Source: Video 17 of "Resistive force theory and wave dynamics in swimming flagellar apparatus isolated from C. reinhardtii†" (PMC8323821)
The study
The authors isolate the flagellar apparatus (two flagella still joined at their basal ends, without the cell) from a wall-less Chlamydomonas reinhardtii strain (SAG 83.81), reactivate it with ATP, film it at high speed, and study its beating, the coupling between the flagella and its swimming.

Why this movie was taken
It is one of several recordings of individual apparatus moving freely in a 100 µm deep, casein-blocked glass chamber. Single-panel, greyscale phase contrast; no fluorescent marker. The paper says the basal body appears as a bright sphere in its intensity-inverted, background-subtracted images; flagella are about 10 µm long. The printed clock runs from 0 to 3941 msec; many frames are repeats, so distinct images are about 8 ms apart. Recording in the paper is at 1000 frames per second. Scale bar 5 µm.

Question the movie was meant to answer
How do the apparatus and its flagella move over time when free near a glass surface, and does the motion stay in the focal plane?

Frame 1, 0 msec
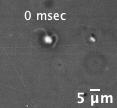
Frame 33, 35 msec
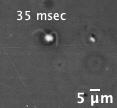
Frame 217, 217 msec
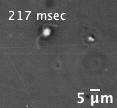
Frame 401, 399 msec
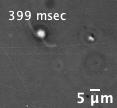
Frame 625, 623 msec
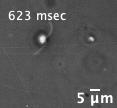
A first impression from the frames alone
One axoneme keeps the static bend of the ciliary waveform while the travelling wave is absent. The quiet flagellum keeps one sense of curvature for about 105 beats, with its tip curving back toward the sphere side; in the symmetric pose at 2142 msec the active flagellum's outer part curves the mirror-image way. It is known that isolated Chlamydomonas axonemes combine a static bend with a travelling wave. Here both states sit on one pair in the same ATP solution, so the movie is probably a natural separation of the two components, with the beating partner as internal control. Whether the quiet arc equals the active one's time-averaged shape has not been shown.

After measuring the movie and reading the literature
Stalled flagellum holds its beating partner's average curve
In one isolated pair of algal flagella with only one beating, the quiet flagellum keeps a nearly constant arc that mirrors the time-averaged shape of its beating partner (its curvature about 10% stronger than the partner's average), closer than any of the 337 single moments of the partner's beat that could be traced.

A Chlamydomonas flagellum's lopsided beat is usually described as a constant bend plus a travelling wave. In this movie of an isolated pair one flagellum beats and the other does not, so the question was whether the quiet one shows the constant bend alone. Two limits come first: the size match holds in one of two apparatuses measured, and nothing here tests its cause.

Both flagella were traced around the bright sphere, and synthetic filaments were recovered to about 0.01 rad/µm. The pair rotates at 1.21 Hz and rocks at 26.6 Hz for 105 beats. In 499 of 564 usable frames the quiet flagellum is an arc of mean curvature 0.289 rad/µm that follows the beat by only 0.016. The fit favoured that sense, but overlays lie on the filament in 50 of 50 frames shown. Its partner's curvature swings by 0.217 around a mean of -0.25 to -0.27, whichever of 12 thresholds and binnings is used. The two means are mirror images within 7-13%, with a wider gap towards the tip (13-21%). None of 337 traced instants of the partner's beat is as close to the quiet profile as its average is, which speaks against a beat stopped at one phase.

The other one-sided swimmer that could be measured, s013, looks straight at first. Over time its curvature alternates at 2.44 Hz in antiphase with its partner's, which fits two opposite arcs on a rolling body; rolling is inferred. There the quiet arc is about half the partner's. So the sense repeats and the size does not. A third movie goes out of plane and was only viewed.

The best reading, at about 0.65 for this pair, is that the quiet axoneme kept the static bend and lost the wave. A chance bend from damage is the main rival. The basal stretch under the sphere is unseen, 40% of active frames were dropped and part of the taper is method, so the 10% difference should not be over-read. Whether quiet dyneins are off, in rigor or steadily pulling cannot be told.

The source paper mentions inactive partners as a yield problem and gives arcs of 0.268-0.285 rad/µm for beating flagella. Sartori et al. report about 0.25 rad/µm and already state that static and dynamic parts exist independently, citing bent, non-motile cilia at low ATP. This is a new case of a known separation. What it adds is the comparison on one joined pair in one solution, which I did not find in the passages read or searches made. A useful next step is to measure more one-sided pairs, with ATP removed afterwards.

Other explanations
1. Damage or partial demembranation leaving an unrelated set bend that happens to match: agreement in sense and size argues against; the half-size arc in s013 and a single matching pair keep it open. 0.2. 2. A beat frozen at one phase (arrest or rigor): 0 of 337 traced partner instants match the quiet profile as well as the mean does; but about 40% of frames are untraced and the quiet flagellum's own earlier waveform is unknown. 0.08. 3. Bend imposed by drag: beat-locked modulation is only 0.016 against a mean of 0.289, so rocking is not the cause; the 1.2 Hz rotation is much slower, so it should matter less (inference, not modelled). 0.04. 4. Tracking or projection artefact: synthetic recovery, overlays on both filaments. 0.03. The movie cannot say whether quiet dyneins are off, in rigor or steadily active. For s013, a slow active bending at 2.44 Hz instead of rolling is not excluded; the same rate in the beating partner favours rolling.

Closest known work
PMC4924999 (Sartori et al. 2016, eLife; passages opened) is the nearest: it separates static mode (about 0.25 rad/µm, near-constant along length) from dynamic mode and states that they can exist independently, citing bent non-motile cilia at low ATP and symmetric mbo2 beats (Geyer et al. 2016, not opened, not found in the open search). Same: the concept, size and shape of the arc. Left as new: the comparison within one joined pair, in one solution. PMC8323821 (source; passages opened): beating pairs' mean arcs and videos of inactive partners, without the comparison in what I read. PMC12423655 (title and abstract opening only): mean shape changes separately with viscosity. PMC6249098 (title and opening only): dynein states in bent cilia.

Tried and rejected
First quiet trace without limits jumped to the active flagellum in some frames and was redone with limits that favour one sense. s013's quiet flagellum first looked like a straight counterexample (median curvature 0.0); its time course alternates sign at 2.4 Hz in antiphase with its partner. Frozen-phase idea tested and disfavoured. s009 not measured because it moves in 3D. Geyer et al. 2016 was not retrievable by search.

